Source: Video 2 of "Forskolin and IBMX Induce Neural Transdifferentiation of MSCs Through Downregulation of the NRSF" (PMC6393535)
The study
The authors culture mesenchymal stem cells (MSCs) from rat bone marrow and test whether the transcriptional repressor NRSF is involved in the neural-like features, including responses to neurotransmitters, of MSCs treated with the cAMP-raising drugs forskolin and IBMX.

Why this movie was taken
It is the negative control for the NRSF knockdown experiment. The MSCs were transfected with scrambled siRNA, loaded after about 72 h with the calcium dye Fluo-4, and imaged live on a confocal microscope at 37 °C. Colour is a spectral intensity scale: cooler colours (blue) mean lower Fluo-4 signal, warmer colours higher signal, so higher calcium. Single panel. According to the methods, images were taken every 1.137 s, 200-300 per recording, and dopamine (final 100 µM) was added in buffer after the first 15-20 images. The file seems to show each image about twice (555 frames). No clock or scale bar is visible in the first and last frames.

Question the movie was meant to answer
Does the calcium signal of control MSCs change after dopamine is added, and if so in how many cells, how strongly and when?

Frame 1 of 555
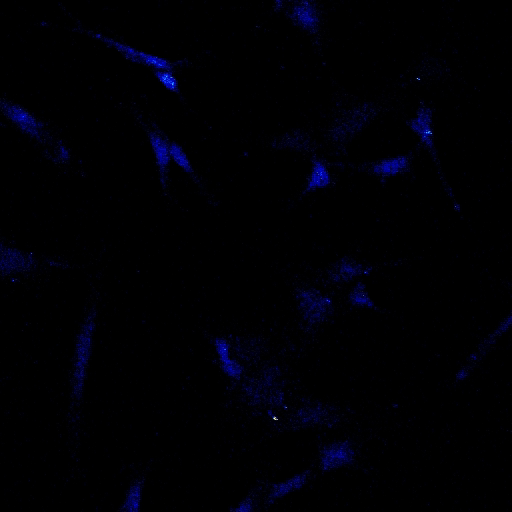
The mesenchymal stem cells are at rest, holding cytosolic calcium low before dopamine is due. About two dozen cells show weak Fluo-4 signal, with no cell body near the top of the scale. Cells of this kind generally keep free calcium near 100 nM by pumping it into the endoplasmic reticulum and out across the plasma membrane. A receptor that activates phospholipase C can reverse this within seconds, because IP3 opens the store and plasma-membrane channels may then add calcium influx.

Dopamine will test whether these cells have receptors coupled to that machinery. D1- and D2-type receptors classically act through cAMP, so a calcium rise would need Gq or Gβγ coupling or, at 100 µM, perhaps adrenergic receptors. In adipose MSCs, noradrenaline releases calcium through α1 and α2 receptors (PMC5011778). NRSF represses many neuronal genes, and scrambled siRNA should leave it in place, so this movie sets the baseline for the knockdown.

The cells range from slender spindles with long processes to broad, faint, spread cells, as is typical of marrow stroma. A compact cell touching a spindle-shaped neighbour is brightest, but Fluo-4 is not ratiometric, so thickness or dye loading could explain this as well as higher calcium. The few intense specks are probably trapped dye or debris. Each cell must therefore be judged against its own baseline.

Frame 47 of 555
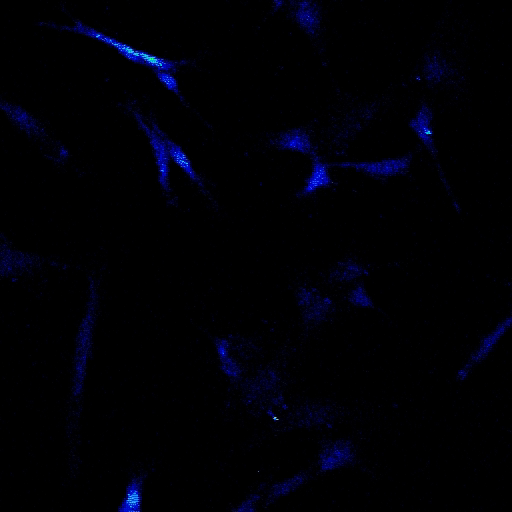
A subset of the control cells has begun to raise cytosolic calcium, so NRSF-intact MSCs are not uniformly silent. Fluo-4 shows no rise for about 39 images, then climbs within roughly eight. All images are distinct, so at the stated 1.137 s each this means about 44 s without a rise, then one lasting about 9 s; a faster frame rate would shorten both. Dopamine was due after images 15–20, so the response lags it by some 20–25 images, which fits slow mixing or a later addition.

The slender spindle cell and the lower-edge cell reach about three times their starting signal. One of the paired spindle cells and the triangular cell rise less, while the triangular cell's faint neighbour reaches four times its own low start.

The compact cell that began brightest shows no clear rise, even though it touches the spindle cell, and most cells in the lower half stay low. This patchiness argues for cell-by-cell differences in receptors or stores, and shows that starting brightness did not predict responsiveness. IP3-driven store release would fit the speed, but the flow of added buffer could also trigger calcium entry or ATP release. Many cells, including the elongated one at the upper left, dim by about 5–15% from about image 30; this may be a small focus shift on addition or a true fall in calcium.

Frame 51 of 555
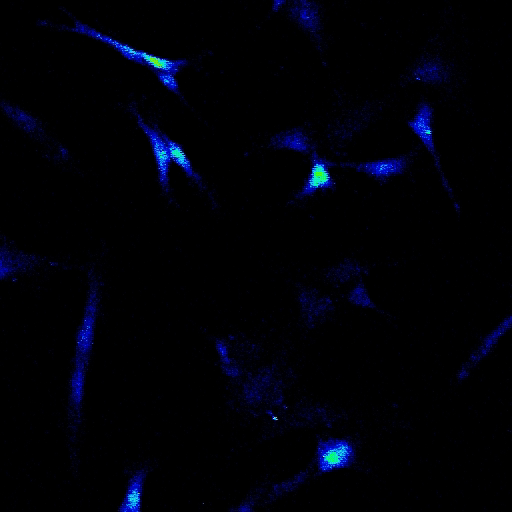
More control cells release calcium into the cytosol, each after its own delay. Over four images (about 4.5 s), a rounded cell in the lower half goes from near rest to one of the strongest signals. It rises first at the margin facing its elongated neighbour, then across its body, as expected if local store release recruits IP3 receptors further in. The triangular cell more than doubles almost in parallel, and both paired spindle cells and the long slender cell climb too. The first responder's signal now peaks in its cell body, while the lower-edge cell gains more slowly as it nears its maximum.

The spread cells near the rounded cell stay faint, which makes a focus shift an unlikely cause of the large rises. Separated cells rise while some close neighbours do not, so a shared stimulus with variable sensitivity fits better than spread through contacts. Some quiet cells noted earlier were therefore merely late. Dopamine remains the likely trigger, though flow from the addition is not excluded.

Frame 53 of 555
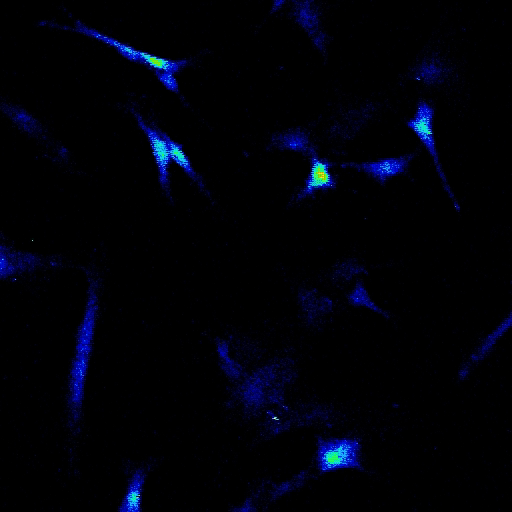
Calcium release is still recruiting control cells two images (about 2 s) later, while the earliest responders are no longer climbing. The upper cell with a long trailing process now rises steeply, in its body and more weakly along the process. The dimmer of the paired spindle cells catches up with its partner. The triangular cell climbs further and now has the strongest signal, whereas the first responder and the lower-edge cell hold roughly steady, as if release and pumping were near balance.

In the rounded cell, the rise reaches the far margin and fills out its angular outline, consistent with calcium spreading through the cytosol over about five images. The signal remains strongest where it began, though cell thickness may contribute.

The spread cell beside it also brightens by about two-thirds, mainly at its centre, so its earlier silence may have been delay. Its signal is still low enough for focus to matter. Staggered onsets still suggest differing receptor or store sensitivity, probably combined with uneven dopamine arrival.

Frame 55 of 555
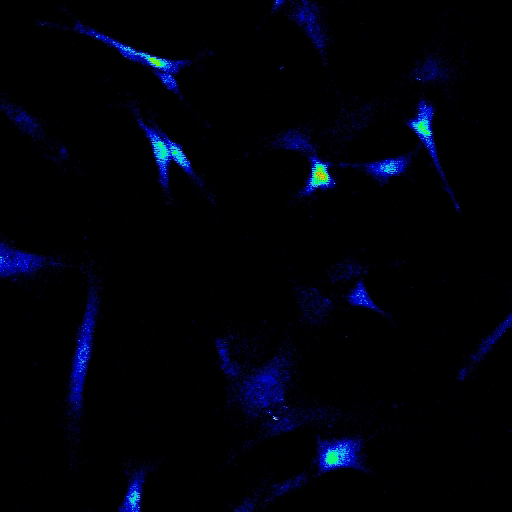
Late-responding control cells are now raising calcium while most early responders hold near a plateau, so over these two images (about 2 s) the population response grows mainly by recruiting more cells. In the cell at the left edge of the field, Fluo-4 signal rises along the visible body within one or two images, too fast here to resolve where release began. The small triangular cell in the lower half also brightens throughout its body.

The spread cell noted last time continues to brighten, and its signal now fills more of the central cytoplasm. This makes a true delayed calcium rise more likely than a focus change, especially as the faint spread cell beside the small triangular cell does not brighten.

The first responder, rounded cell and larger triangular cell change little, probably because calcium removal now nearly balances release and any influx. The compact cell touching the first responder still shows no clear rise, so contact alone has not passed the response on.

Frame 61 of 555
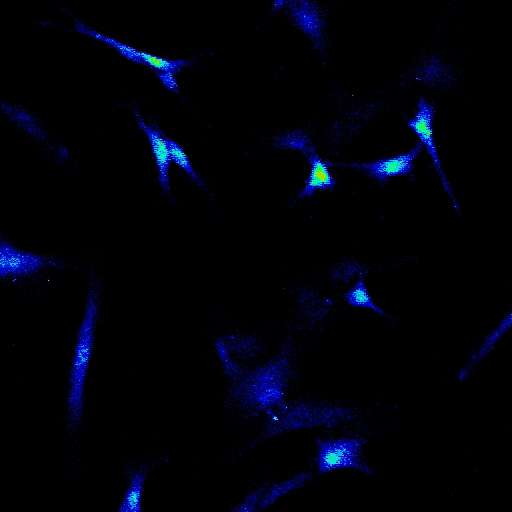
Control cells are now moving in opposite directions: late responders are still raising calcium while the rounded cell begins to recover. Over six images (about 7 s), Fluo-4 signal in its brightest region falls, suggesting that pumping into the endoplasmic reticulum and out of the cell now outpaces release. The larger triangular cell eases slightly, whereas the first responder roughly holds.

The triangular cell's elongated neighbour climbs to a strong signal through its body and toward the upper cell with the trailing process. It meets or nearly meets both active cells, so gap-junction coupling is possible, but its own delayed response would look the same. The small triangular and left-edge cells also climb further.

Near the rounded cell, a spread cell and a long slender cell now brighten along their length, so some earlier silence there was delay. The faint cell beside the small triangular cell remains unresponsive. Opposing changes in close neighbours argue against a field-wide focus shift and favour cell-specific calcium kinetics.

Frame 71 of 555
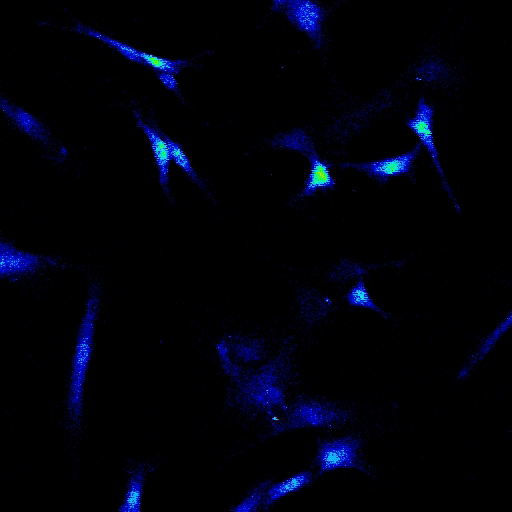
Calcium release is still recruiting late control cells about 30 images (35 s) after the first clear rises, while the early response slowly declines. The slender cell beside the rounded cell climbs most, more than doubling over these ten images (about 11 s), and is still rising. Its signal starts in the middle of the body and spreads toward both ends, reaching the end facing the rounded cell late, so calcium or IP3 entering from that neighbour is an unlikely trigger. The spread cell between the slow-fading central cell and the rounded cell also rises, mainly in its thicker middle. The cell at the upper edge and the elongated one at the upper left brighten more gradually, far from this group, so local spread cannot explain all late onsets. Slow dopamine mixing or a high release threshold probably contributes.

The rounded cell keeps losing signal and the lower-edge cell starts to fall, consistent with pumps outpacing release. The larger triangular cell eases only slightly and the first responder stays high, so recovery varies too. Sustained influx could hold these plateaus, but this movie cannot separate it from continued store release.

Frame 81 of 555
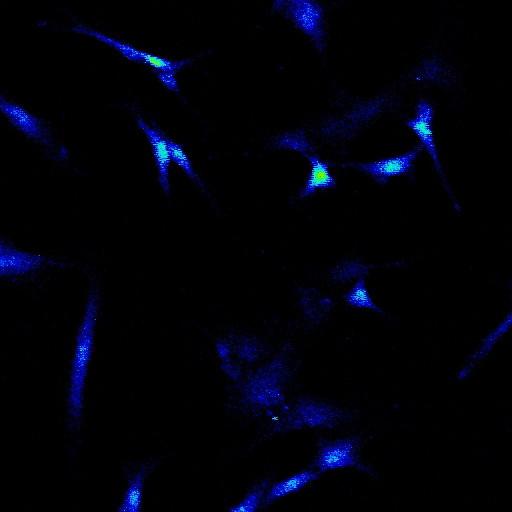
The control population is passing from recruitment to slow recovery, but two late cells still raise calcium over these ten images (about 11 s). The elongated cell at the upper left climbs to its peak, about twice its starting signal, and the broad, faint cell above the larger triangular cell nearly doubles. Both had dimmed slightly before rising, but they now stand well above their starting levels, so return from a focus dip cannot explain the gains.

The triangular cell's elongated neighbour, a late responder, is already losing Fluo-4 signal, as is the upper cell with the trailing process. The brighter paired spindle cell and the first responder ease by less than a tenth or so. Calcium pumps probably now outpace release as IP3 production falls or IP3 receptors inactivate, although the signal cannot tell these apart.

The larger triangular cell falls only about half as steeply as its elongated neighbour, so each cell seems to set its own recovery, and any coupling between them is too weak to equalise their calcium. Uniform dye bleaching would not produce rises beside falls.

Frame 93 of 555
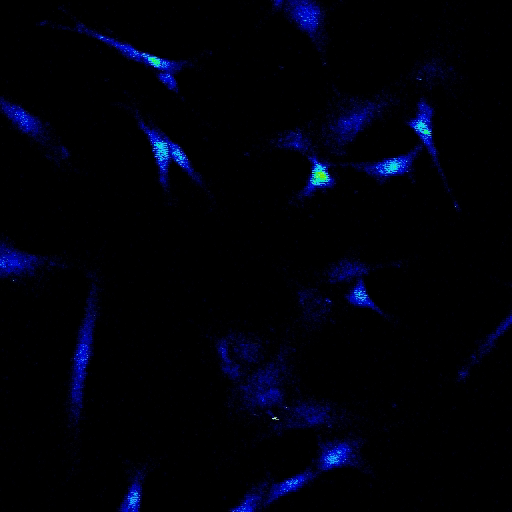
A very late control cell is still raising calcium while most of the population slowly recovers. The broad, faint cell above the larger triangular cell nearly doubles again over these twelve images (about 14 s) and levels off at about four times its starting signal, strongest in the central body. Its neighbours do not brighten with it, so this is a real response rather than a focus shift. Its onset, roughly 30 images (35 s) after the first clear rises, and its gentle slope would fit weak receptor drive or slow influx rather than explosive store release, although thin cytoplasm also yields less Fluo-4 light.

The faint cell above the small triangular cell gains about half again and now exceeds its starting level, so it is a late responder beginning its rise.

The larger triangular cell and the first responder ease slowly, by about a tenth or less, whereas the slender cell beside the rounded cell, now past its peak, loses signal faster. Calcium removal and continued entry or release therefore probably balance differently in each cell.

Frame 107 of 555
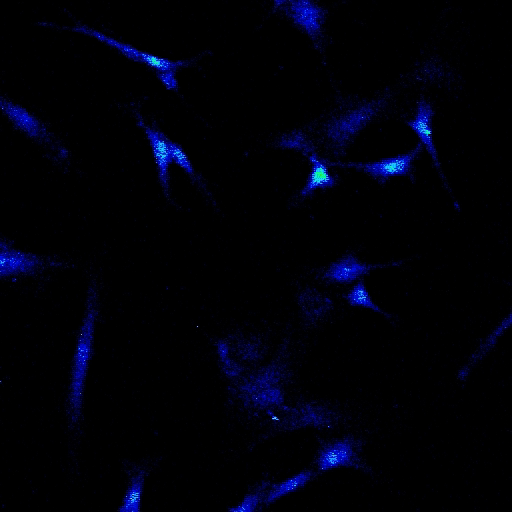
The faint cell above the small triangular cell now mounts a full calcium response, reaching half its rise about 50 images (58 s) after the first responder did. Its Fluo-4 signal doubles over these fourteen images (about 16 s) to some 3.5 times its start, first through the cell body and then more strongly at its centre, while its fine process becomes easier to follow. The gain noted last time was therefore the foot of a genuine, very late response. The small triangular cell touching it eases slightly over the same period, which argues against a focus shift. It was active long before this neighbour rose, so rapid spread through their contact is unlikely. Slow build-up of IP3 toward the release threshold, or slow influx, would fit better. The other faint cell beside the small triangular cell still shows no rise.

The first responder and the larger triangular cell continue to decline, with weaker peaks in their bodies. The broad cell above the triangular cell also starts to fade from its fourfold peak. Removal is now outpacing calcium supply even in the most persistent cells, although slight bleaching could contribute.

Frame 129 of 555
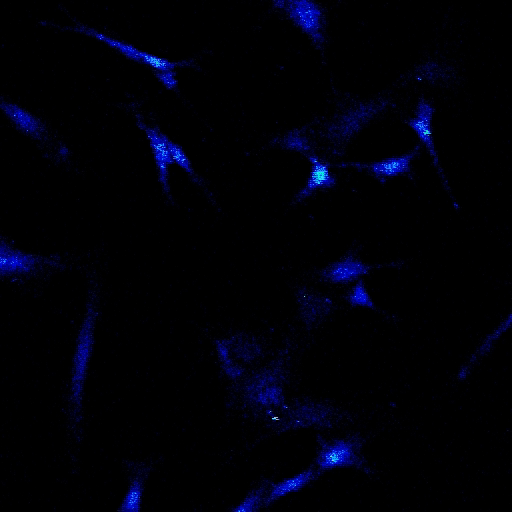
The control population is in slow recovery over these 22 images (about 25 s), but several cells interrupt the fall with small second rises. The spread central cell and the larger triangular cell's faint neighbour gain roughly a tenth and then fall again, while the slender cell beside the rounded cell and the cell at the upper edge turn upward by about a twentieth. The rounded cell, which peaked and fell early, holds nearly steady. These pauses and rises come at different moments in separate cells, so they probably reflect brief renewed release or entry in each cell rather than a shared stimulus.

Calcium falls gradually elsewhere. The larger triangular cell remains the strongest, but its peak weakens and its elongated neighbour fades further. The first responder eases, and the small triangular cell loses the bright centre it still had. The isolated long slender cell and the broad cell above the larger triangular cell also dim. The latest responder has passed its peak and begins to fall. Steady or rising cells among falling ones make bleaching or focus drift a poor explanation for the whole decline, though either could add to it. Waning IP3 drive or receptor desensitisation would fit the overall trend.

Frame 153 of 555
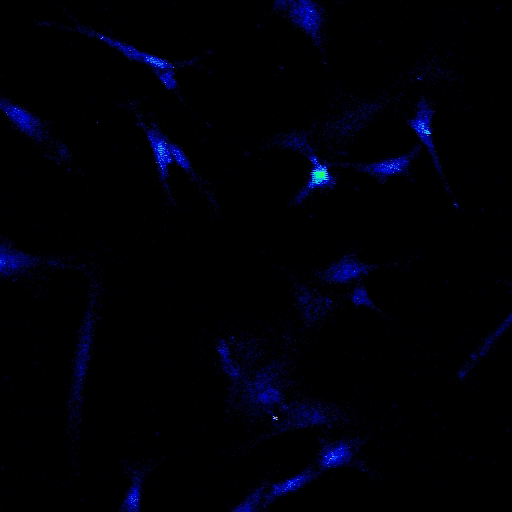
Several control cells are raising calcium again while others continue to recover over these 24 images (about 27 s). The larger triangular cell gains nearly a fifth, peaks, and starts to ease, with the signal concentrated in the cell body rather than the processes. The brighter paired spindle cell makes a smaller second rise at about the same time. The upper-left elongated cell, the two spread cells near the rounded cell and the slender cell at the right edge of the field climb again toward the end of the interval, by roughly 15–25%. Such rises are now part of the response of many cells. Renewed IP3-driven release from partly refilled stores is plausible, as is extra influx.

The triangular cell's elongated neighbour does not rise with it and the broad cell above keeps fading, so the new signal does not visibly spread, and a field-wide focus shift would not lift some cells while lowering others. The small triangular cell and the latest responder touching it also dim, as does the weaker paired spindle cell, consistent with pumps clearing calcium as stimulation wanes. The first responder eases too. One further rise per cell is not yet an oscillation.

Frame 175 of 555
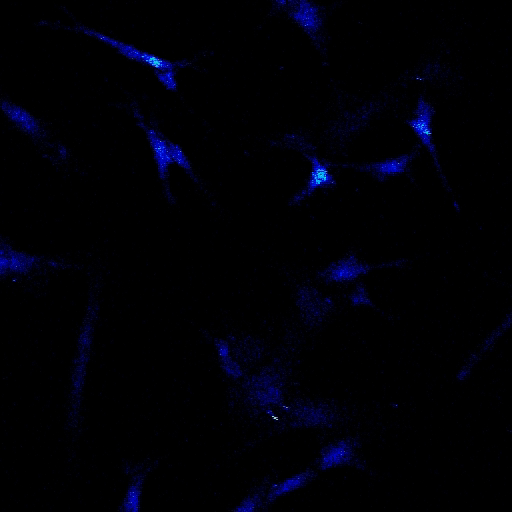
Most control cells that rose a second time are now clearing that calcium, while the first responder makes a small second rise of its own. Over these 22 images (about 25 s) Fluo-4 signal in the larger triangular cell falls steadily by about a quarter, still among the strongest in the field. Its outline barely changes as the signal falls, which makes rounding of the body a weaker explanation than a true calcium change. The upper-left cell and the spread cells near the rounded cell peak early and then fall. Release from partly refilled stores, followed by pumping, would fit all of these.

The first responder, which had been falling since its early peak, climbs by about a tenth and then starts to ease, so its calcium supply had not simply run down. Its rise comes after the others, so the cells again keep separate timing.

The rounded cell loses its brighter centre, the small triangular cell reaches its starting level, and the faint neighbour of the larger triangular cell is back near its own. The latest responder and the brighter paired spindle cell also ease. Losses beside a gain show that bleaching or focus drift alone cannot explain the recovery. With no new responder, the population is probably settling as receptor drive wanes, each cell at its own rate.

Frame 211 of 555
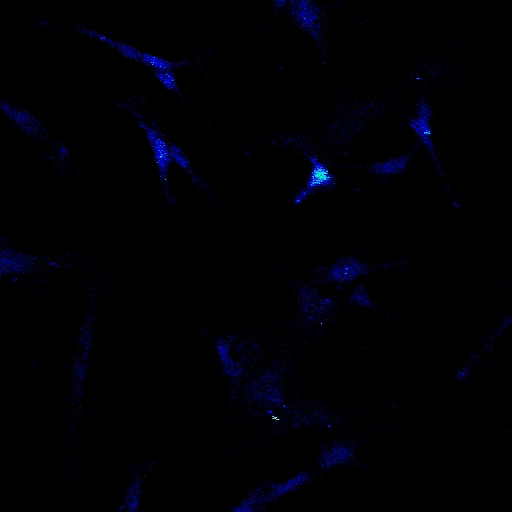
Two control cells are raising calcium for a third time while most others continue to recover. Over the last 20 images (about 23 s) of this 36-image interval, Fluo-4 signal builds in the larger triangular cell by about a quarter, to the strongest level in the field, and the short process pointing away from its elongated neighbour brightens too. The neighbour fades meanwhile, so the signal again stays within one cell. The brighter paired spindle cell makes its own third rise earlier in the interval, gaining about a sixth, and subsides before the triangular cell peaks. Repeated rises in separate cells at different times suggest slow, irregular oscillation, in which stores refill and IP3 receptors recover before releasing again, though varying influx is possible.

The first responder loses its bright centre and comes close to its starting level, about three minutes after its first rise, leaving it similar in brightness to the compact cell beside it, which holds roughly steady. Most other cells dim gradually, consistent with calcium removal plus perhaps some bleaching. Bleaching cannot explain the two renewed rises.

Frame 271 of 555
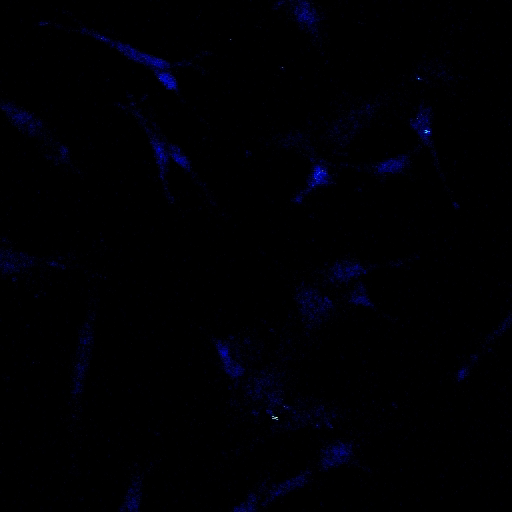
The larger triangular cell is clearing its third calcium rise, and no other control cell clearly begins a new one over these 60 images (about 68 s). Its Fluo-4 signal loses about half of the excess in the first 25 images or so, then declines more slowly toward the level of the other cells, in both the body and the short process. A fall that slows as it nears rest is what pumping into the endoplasmic reticulum and across the plasma membrane should produce once release or influx subsides. With its elongated neighbour out of step throughout, its rises of uneven spacing fit irregular oscillation within one cell better than a steady gain in influx.

The brighter paired spindle cell also fades early, ending level with its partner, which itself loses about a third. The first responder eases further after a slight bump, and the latest responder halves, back to its starting level. The compact cell touching the first responder changes little, so neither bleaching nor focus drift readily explains the selective losses. Some four minutes after the first rises, most cells are at or a little below their starting signal, probably through waning receptor drive, although dopamine oxidation could contribute.

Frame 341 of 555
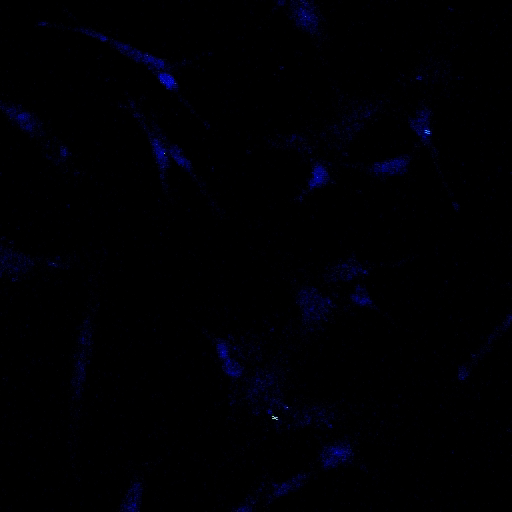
The control population has largely settled, but one cell makes an isolated late calcium rise during these 70 images (about 80 s). In the slender cell at the right edge of the field, Fluo-4 signal creeps up, then jumps to nearly double its preceding level near image 309, strongest in the mid-body, and falls back within about 20 images. No other cell rises with it. Leftover dopamine acting on a refilled store could cause this, but MSCs also show spontaneous calcium oscillations (PMC5397732), so it need not be a dopamine response.

The larger triangular cell finishes clearing its third rise: its signal falls modestly over the first 30 images, then stays nearly level, while its short process fades. It does not begin a fourth rise, so its activity may be waning as receptor drive falls, or the next interval may simply be longer.

The latest responder, beside the small triangular cell, loses more signal and ends below its starting level. The paired spindle cells and the triangular cell's elongated neighbour only flicker around steady levels. The compact cell touching the first responder also roughly holds and is now the brightest cell body. Having shown no clear rise, it probably owes this to dye loading or thickness, and its stability means little bleaching or focus loss over this stretch.

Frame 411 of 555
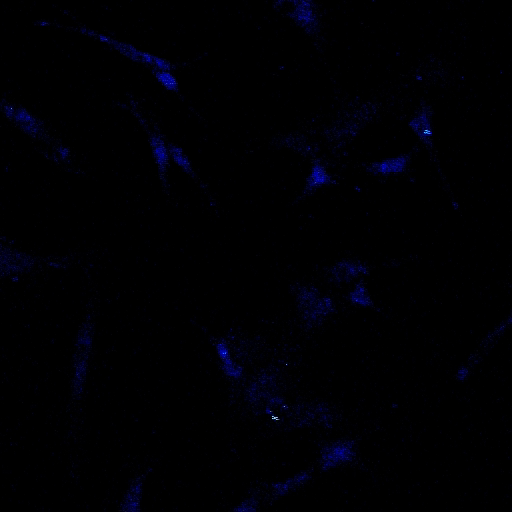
The control cells are now holding calcium at a low, steady level over about 70 images (80 s), apart from a slight gain in one. The larger triangular cell, which rose repeatedly, only flickers around its level. Its earlier rises began roughly 60–85 images (70–100 s) apart, and about four minutes have now passed since the third began. That makes waning drive more likely than the simply longer interval I left open last time.

The small triangular cell brightens by about a fifth toward the end of the interval while its touching neighbour, the latest responder, stays faint. This is tiny beside its first response, so a weak renewed release or a slight change in cell height could explain it. The paired spindle cells stay level, so the losses that marked recovery have largely stopped. Leak and influx are probably now balanced by pumping into the endoplasmic reticulum and out across the plasma membrane. Dopamine was presumably not washed out, so receptor desensitisation, dopamine oxidation or uptake could explain the quiet. Incompletely refilled stores could too, since nothing here tests whether these cells could still respond to a fresh stimulus.

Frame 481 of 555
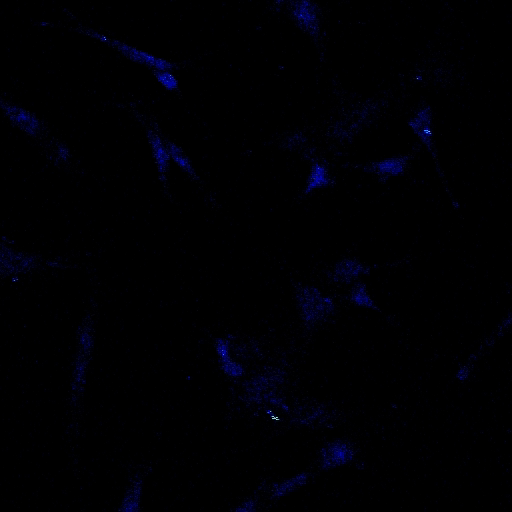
The control cells stay near calcium rest for another 70 images (about 80 s), with no strong new rise and no further clear recovery. The larger triangular cell, which rose three times, only flickers, now more than five minutes after its third rise began, so waning drive looks more likely still. The small triangular cell keeps its slight gain for some 30 images and then drifts back down, so that gain was a weak, slow event. The elongated neighbour of the larger triangular cell and the paired spindle cells hold their levels, which suggests that leak and pumping are balanced.

The cells keep their outlines, thin processes and weak Fluo-4 signal, so dye loss through ruptured membranes or gross detachment does not explain the quiet. About eight minutes after the first rises, the response of these NRSF-intact cells therefore looks like a self-limited episode. Whether receptors desensitised, dopamine lost potency or stores stayed partly empty remains untested, and without a buffer-only addition, dopamine itself is still only the probable trigger.

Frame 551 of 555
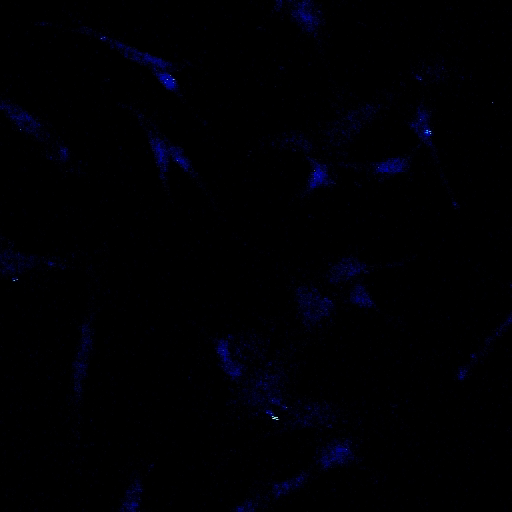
The control cells end the recording near calcium rest: over the last 70 images (about 80 s) none begins a clear new rise, and Fluo-4 signal in the larger triangular cell and the paired spindle cells only flickers. Leak and pumping therefore still appear balanced more than nine minutes after the first rises, and the triangular cell's repeated activity has not resumed.

For the movie's question, 22 of 25 visible control cells at least doubled their signal, beginning some 20–25 images after dopamine was due. They reached half their rise over a spread of 54 images (about one minute) and peaked at roughly two to six times their starting signal. Around half of the responders rose or paused again during recovery, two cells rose clearly three times, and the compact cell and two others showed no clear rise. MSCs with NRSF presumably intact can thus mount this response, so knockdown would have to change how many cells respond, how strongly or with what timing, rather than create responsiveness from nothing. Dopamine is the probable trigger, but without a buffer-only addition or receptor blocker, flow and receptor identity remain open.

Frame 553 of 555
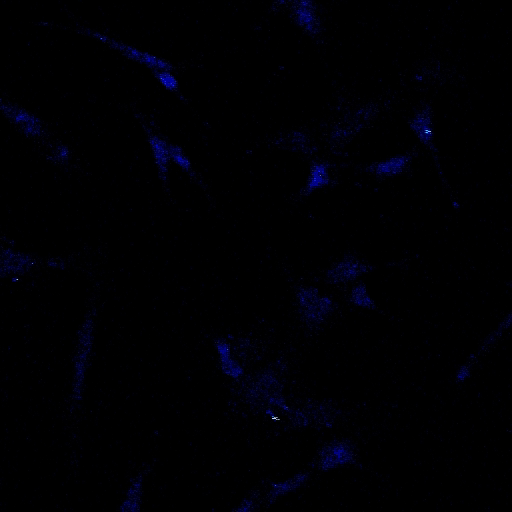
The control cells remain at calcium rest over these last two images (about 2 s), and none begins a new rise. Fluo-4 signal in the larger triangular cell, its elongated neighbour and the late-responding group around the small triangular cell varies only pixel by pixel, as expected from the few photons that dye at low calcium emits. A new IP3-driven release should instead brighten a connected region of cytoplasm and keep climbing, as the rounded cell did within about four images early in the movie.

An interval this short can exclude an abrupt release but not a slow drift, so it adds little to the earlier evidence that leak and pumping are balanced. Whether the cells are desensitised, short of stored calcium or simply no longer stimulated stays open, because the recording ends without a second challenge.

